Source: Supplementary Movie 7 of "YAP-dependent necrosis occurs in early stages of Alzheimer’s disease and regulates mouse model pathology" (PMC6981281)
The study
The authors examine whether, when and how neurons die in Alzheimer's disease, using patient samples, mouse models and human iPSC-derived neurons. The cultured neurons are either normal or carry one or two copies of the APP KM670/671NL mutation, introduced by genome editing into the same normal line. Some cultures are treated with sphingosine-1-phosphate (S1P) or an AAV expressing YAPdeltaC.

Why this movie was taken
It is the normal, unedited, untreated control in a set of live recordings that compares genotypes and treatments. Red is ER-Tracker Red, which stains the endoplasmic reticulum; green is BTA1, a dye used to show intracellular amyloid beta. The grey background appears to be a transmitted-light image (not stated). Single panel. The methods give 60x magnification and one image every 30 min for 48 h; this file has 34 frames with no printed clock or scale bar, so its exact time span is unsure.

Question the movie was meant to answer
In untreated normal neurons, how do the ER, the BTA1 signal and the cell's shape and survival behave over time?

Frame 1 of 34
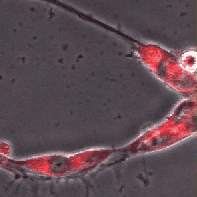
These are human iPSC-derived neurons with an unedited APP gene, and their ER is the organelle under test. The ER folds membrane and secreted proteins, including APP, stores calcium and makes lipid. A healthy neuron keeps it as a fine network of sheets and tubules filling the soma around the nucleus and thinning into the neurites. APP is cleaved to amyloid beta along the secretory and endosomal route, so BTA1 asks whether peptide builds up inside the cell. In other work, loss of YAP-dependent transcription has been linked to ER swelling and slow necrosis, which is why the comparison cultures receive S1P or YAPdeltaC. This control sets how much ER change, amyloid and death occur without the mutation.

At the start the neurons look alive and attached. ER-Tracker fills spindle-shaped somata joined in chains, leaving paler ovals that are probably nuclei, and no large ER-filled balloon bulges from them. The upper neuron extends a long, straight neurite with little ER label, and fine processes, either filopodia or retraction fibres, anchor the lower chain. BTA1 is essentially undetectable, so little amyloid is reported. One rounded, refractile cell beside the upper cluster may be loosely attached, dividing or dying; a single frame cannot tell.

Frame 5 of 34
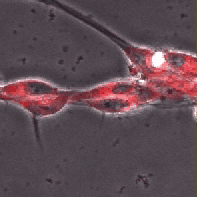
The neurons are pulling together into one cluster, while their ER stays organised. The lower chain sweeps sideways toward the upper group and closes the gap between them, while specks on the dish stay put, so the cells are really moving. Probably actomyosin tension along joined cells and neurites is overcoming their grip on the dish. The fine processes trail on the side the chain is leaving and dwindle to one prominent strand, which favours retraction fibres over exploratory filopodia. The upper group first draws back and rounds, then spreads again and merges with the chain, its neurite still attached.

ER-Tracker still surrounds clear nuclei. The bulge on the chain holds a nucleus and ER, so it is a soma shifting out of line, not an ER balloon. BTA1 remains undetectable in the somata. The very bright compact body now in the cluster may be the earlier refractile cell, perhaps dying; saturation hides any dye inside it. Its neighbours look intact.

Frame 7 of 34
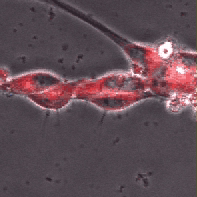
The neurons keep compacting as the chain reels in toward the cluster, and their ER stays in place while they do it. The chain's trailing soma both rises and slides inward, and the thick strand behind it thins to faint threads, which supports the retraction-fibre reading. A small, rounded, ER-labelled body comes into view at the chain's far end. A similar body sat there at the start, so it is probably the same one carried back in rather than a new cell. Within the cluster, ER-Tracker brightens around a second refractile spot, probably because somata are rounding and piling up, though local ER swelling cannot be excluded. Elsewhere ER still surrounds clear nuclei, with no balloon, and BTA1 stays undetectable in the intact somata.

The bright compact body shifts to the cluster's outer edge with a ragged fringe and a small darker core, so it resembles the rounded cell of the first frame. A lobed, granular mass enters from beyond the field along the opposite side. It looks more like dying cells or fragments than dividing ones, but whatever happened to it happened out of view. Some loss probably occurs even in this control, and the attached neighbours look unharmed.

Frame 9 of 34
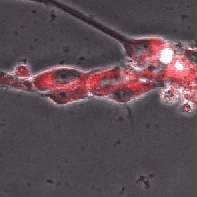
The chain keeps closing on the cluster, and the neurons now overlap more tightly where the two meet. The somata slide along together with their ER still wrapped around clear nuclei, so contraction continues without ballooning. The upper neuron changes from a wedge to a dome while keeping its neurite, probably because crowding lifts its soma. At its base the ER label turns coarse and granular where a small, rounded ER-labelled body had been wedged into the notch, so overlapping cells, that body merging into the pile, or a damaged cell could all explain it.

The clearest process still on the chain trails behind one frame and leans in the direction of travel the next, its tip moving too. It has therefore either lost its grip or is a new exploratory process, which weakens a purely retraction-fibre reading.

The granular mass resolves into separate round bodies with speckled ER label, favouring cell fragmentation. The small rounded ER-labelled body rides along at the chain's trailing end. It resembles the one present there in the first frames, so it was probably not newly shed; it could be a remnant or a small rounded cell. The saturated body moves back inward and looks solid again. BTA1 shows no rise in intact somata.

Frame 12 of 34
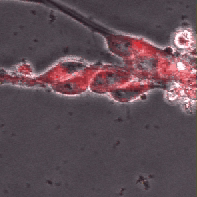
The saturated body at the cluster's edge changes from a compact, smooth cell to a rough, swollen one, a possible death in this control. It enlarges by about 40% in area for one frame, then its outline turns ragged and granular, and next a rounded body with a refractile rim and ER-labelled core sits outside the cluster. If these are the same cell, blebbing and early death fit better than division, since no paired daughters appear. But the refractile cell in the first frame had the same rim and core, so a rounded, loosely attached cell shifting in height is also possible. The fragments on the opposite side persist.

Neighbouring neurons stay intact. The coarse area beneath the upper neuron now shows a paler area ringed by ER, probably a nucleus, which favours overlapping cells over damage. The upper neuron's soma shifts outward along its neurite, probably pulled by neurite tension, while the chain's trailing somata still crowd inward: compaction is not one-way. The chain's fine processes double, then shorten and fade within a few frames, so they are labile, whichever type they are. ER ballooning and a BTA1 rise remain absent from intact somata.

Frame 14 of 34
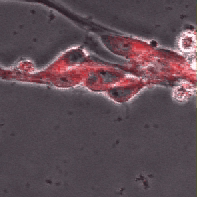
The neurons ease from compacting to stretching out, and their ER stays organised as they reshape. Several chain somata slide slightly away from the cluster while specks on the dish stay put, so inward tension has probably relaxed or been matched by pull from the chain's far end. The chain's upper soma rises toward the neighbouring neurite and rounds around its clear nucleus. Over the two steps, a thin, ER-poor veil or process fills the gap between that soma and the neurite's base. It is probably a lamella or new contact, though its cell of origin is unclear. The upper neuron lengthens, with an ER-poor taper leading into its neurite.

The rounded body outside the cluster persists with a speckled core, and still no paired daughters appear. Opposite it, the fragments reduce to one granular sphere; the rest may have detached, merged or left view. Intact somata show neither ER ballooning nor a BTA1 rise, so nearby death is not visibly spreading to them.

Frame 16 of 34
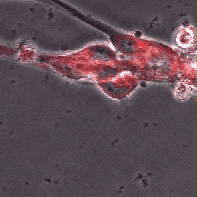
The neurons pull together again, so the stretching I described last time was only a pause. The chain's upper soma slides toward the upper neuron first, its nucleus still ringed by ER. By the end the two meet, and the ER-poor veil between them is gone. That suits a contact that shortened or was covered as the cells met, though the veil's owner remains unclear.

The upper neuron's neurite straightens from a curve into a taut line, and the chain's far arm lifts sideways, both consistent with rising tension. The lowest soma barely travels but rounds up against its neighbours, probably from crowding and weaker grip. It holds a clear nucleus, so this is not ER ballooning. A thin ER-poor ledge now fills the notch beside it, perhaps a small lamella.

The small trailing body rides with the arm and looks larger and rougher, either because it is breaking down or because a second fragment has joined it. BTA1 stays undetectable: no soma rises above the background.

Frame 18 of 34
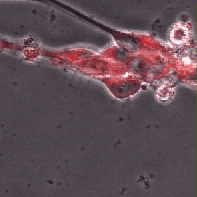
The neurons now compact from both sides, with somata packing over one another while their ER stays organised. The chain's upper soma slides in steadily beneath the upper neuron, its nucleus still ringed by ER. The upper neuron's nucleus flattens from round to elongated as it arrives, probably squeezed by the newcomer. The remaining saturated spot and both rounded bodies shift toward the chain much farther than the specks on the dish, so the cluster's far side is probably being pulled in too.

The lowest soma flattens into a broad-based bulge, and the refractile seam separating it from its neighbours brightens and then thins. In the middle of the cluster a pale, granular, ER-poor patch widens and then closes in the next frame. It stays inside the cell outline, so it is probably a nucleus or a thin region uncovered as somata slide, not a lasting ER balloon.

The granular sphere travels along the cluster's edge, trailing rough material against it. The material is probably debris from a dying cell that is still attached or being dragged, so death-related remnants persist without visible damage to nearby somata. BTA1 again shows nothing above background.

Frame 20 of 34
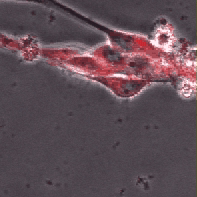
The neurons ease apart and lengthen again, so the tight packing was another reversible swing in tension. The chain's upper soma slips back a little from the cluster with its nucleus clear, and a bright, lens-shaped gap opens above the lowest soma. That undercuts my last reading of steadily closing contact from both sides. The lowest soma tapers from a bulge toward a spindle, and a thin, straight, ER-poor process now joins it to the debris beside the granular sphere. A similar dark strand ran along this edge before the sphere arrived, so it was more likely uncovered than newly drawn out. Along the chain's upper edge, the ER-labelled soma narrows beneath an ER-poor veil, probably a lamella.

The ring-like rounded body turns lumpy and presses against the upper neuron while the sphere travels the opposite way, so the rounded remnants are not all carried by one cluster movement. The chain's trailing body stays rough and granular, consistent with fragmentation. BTA1 stays at background, and intact somata show no ER ballooning.

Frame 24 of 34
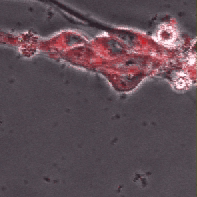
The neurons first go on relaxing outward and only then draw back in, while their ER stays organised. For two frames the upper neuron slides along its neurite away from the cluster, and the chain's upper soma slides up with it until their nuclei lie side by side. In the last two frames both move back inward by about as much. Pull from the neurite therefore probably outweighs cluster tension for a while before giving way. The gap above the lowest soma closes, so that separation was brief, and the straight process to the debris disappears, either retracted or covered.

As the inward return begins, a domed soma with a clear, ER-ringed nucleus appears quickly where the narrow cell lay beneath its veil. That cell probably drew in its lamella and rounded up, or its nucleus slid into view from under a neighbour; the nucleus argues against an ER balloon. Beside it, the upper neuron's neurite separates into two strands, revealing either a bundle or a new branch.

The ring-like body becomes smoother and the trailing body stays granular, with neither dispersing. BTA1 remains at background in intact somata.

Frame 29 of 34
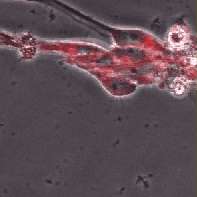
The inward movement continues at first and then stalls, and the domed soma of the last interval flattens. Its nucleus slides toward the cluster for three frames and slips partly back, while the trailing body hardly moves. The ER-labelled arm between them is drawn into a longer, thinner strand and stays thin. An ER-poor veil intermittently lines its upper edge, so the doming was a reversible change of shape or position, not swelling. The chain's former upper soma slips beneath the upper neuron, and a notch opens beside them. The second neurite strand repeatedly separates from the neurite and now meets the upper neuron near its soma, favouring a separate process or branch over a loosened bundle.

A compact ER-Tracker-rich patch beside the upper neuron's nucleus persists, about as bright as before. It travels with that soma and is probably dense or folded ER; early stress cannot be excluded, but it does not balloon. The lowest soma also keeps a clear nucleus and a smooth outline.

The granular sphere swings toward the lowest soma and back, while the ring-like body and trailing remnant persist. BTA1 stays at background, and no intact neuron visibly dies.

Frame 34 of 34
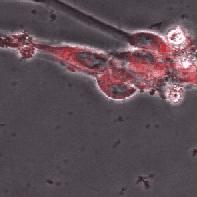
The neurons end the movie alive, with organised ER, as the upper neuron withdraws into the cluster. Its soma slides inward and rounds into a dome while its neurite stays attached, so the neurite's base is carried along. The chain's arm does not follow, and the notch between them widens before narrowing. The second strand no longer stands apart. Instead an ER-poor sheet broadens along the neurite and reaches toward the chain, probably a lamella bridging the notch. In the chain's arm, a flattened cell again thickens into a spindle around a large, clear nucleus, repeating the reversible doming. The lowest soma also rounds up around its nucleus.

In the last two frames the middle nuclei blur behind ER label, probably from overlapping somata, though an ER change there cannot be excluded. The ER-rich patch persists without ballooning. A small refractile body sits near the granular sphere for several frames and is gone by the end. The ring-like body looks smaller and loses its clear core only at the very end, so breakdown or a change in its height would both fit.

This control therefore shows probable scattered death, but no ER ballooning or BTA1 rise in the neurons that stay intact.

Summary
These normal neurons hold an ER network around each nucleus while adhesion and probably actomyosin tension pull joined somata together. At 30 min per frame the file would span about 16.5 h, but if it covers the full 48 h each step is nearer 1.5 h, so frames are the safer clock.

In frames 1–9 the chain sweeps toward the upper group and merges with it, shedding most of its trailing fine processes. From frame 12 to 34 the cells swing between looser (12–15, 20–22) and tighter (16–18, 24–27) packing. The upper neuron slides out along its neurite and back, and is farthest in at frame 34, with its neurite attached throughout. Somata round, flatten and slide past one another. ER-Tracker continues to outline clear nuclei. Its brightness over the cells falls by roughly a third, gradually, which suits bleaching or dye loss better than ER loss. BTA1 never rises above background.

A few cells probably die. A saturated body swells and turns ragged in frames 10–11, and rounded, granular bodies persist at the cluster's edge to the end without visible damage to attached neighbours.

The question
The movie answers partly. In intact neurons the ER stays perinuclear without ballooning (frames 1, 9, 16, 20, 34), and bulging somata contain nuclei, so they reflect shape change. BTA1 is absent, whereas the companion untreated mutant recordings (Supplementary Movies 8 and 9) show it clearly from their first frame and later show pale, rounded swellings bulging from somata. Nothing like those swellings appears here. A review from other work describes the mutant sequence as intracellular amyloid followed by ER expansion and rupture [PMC8251586]. Most attached neurons survive to frame 34 while repeatedly changing shape; probable deaths appear as rounded, granular bodies (frames 7–34).

Four limits remain. Overlap hides the middle somata, especially in the last two frames; saturation could mask BTA1 in the brightest bodies, and display settings may differ between movies; few cells are in view; and no death was followed from a healthy start. One control field cannot show that the mutation causes ER swelling or that S1P or YAPdeltaC prevents it.

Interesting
1. The cluster tightens and relaxes repeatedly (frames 12–34), with the upper neuron shuttling along its own neurite. This could reflect a shifting balance between contractility, neurite pull and adhesion. I am confident of the movement, unsure of the cause. Low-dose blebbistatin, stronger laminin coating or traction-force imaging would test it.

2. Rounded bodies stay attached for many frames, keeping ER-Tracker signal (7–34). The culture may lack efficient phagocytes, or sticky contacts may hold debris. The ring-like body keeps its size for some 20 frames and resembles the refractile cell of frame 1, so it may be a loosely attached cell rather than a corpse. I am confident the bodies persist, moderately confident that the granular ones are dead. Annexin V, a caspase reporter and propidium iodide would identify the death mode; adding microglia would test clearance.

3. A compact ER-Tracker-rich patch sits beside the upper neuron's nucleus from about frame 11 to 34, keeping its brightness while the overall label fades. It could be dense ER sheets, early stress or simply a thicker part of the cell. A normal neuron in Supplementary Movie 1 also carries its ER as a cap on one side of the nucleus, which favours a structural reading; my confidence is moderate. Confocal z-stacks with a luminal ER protein, an XBP1-splicing reporter or electron microscopy would separate these.

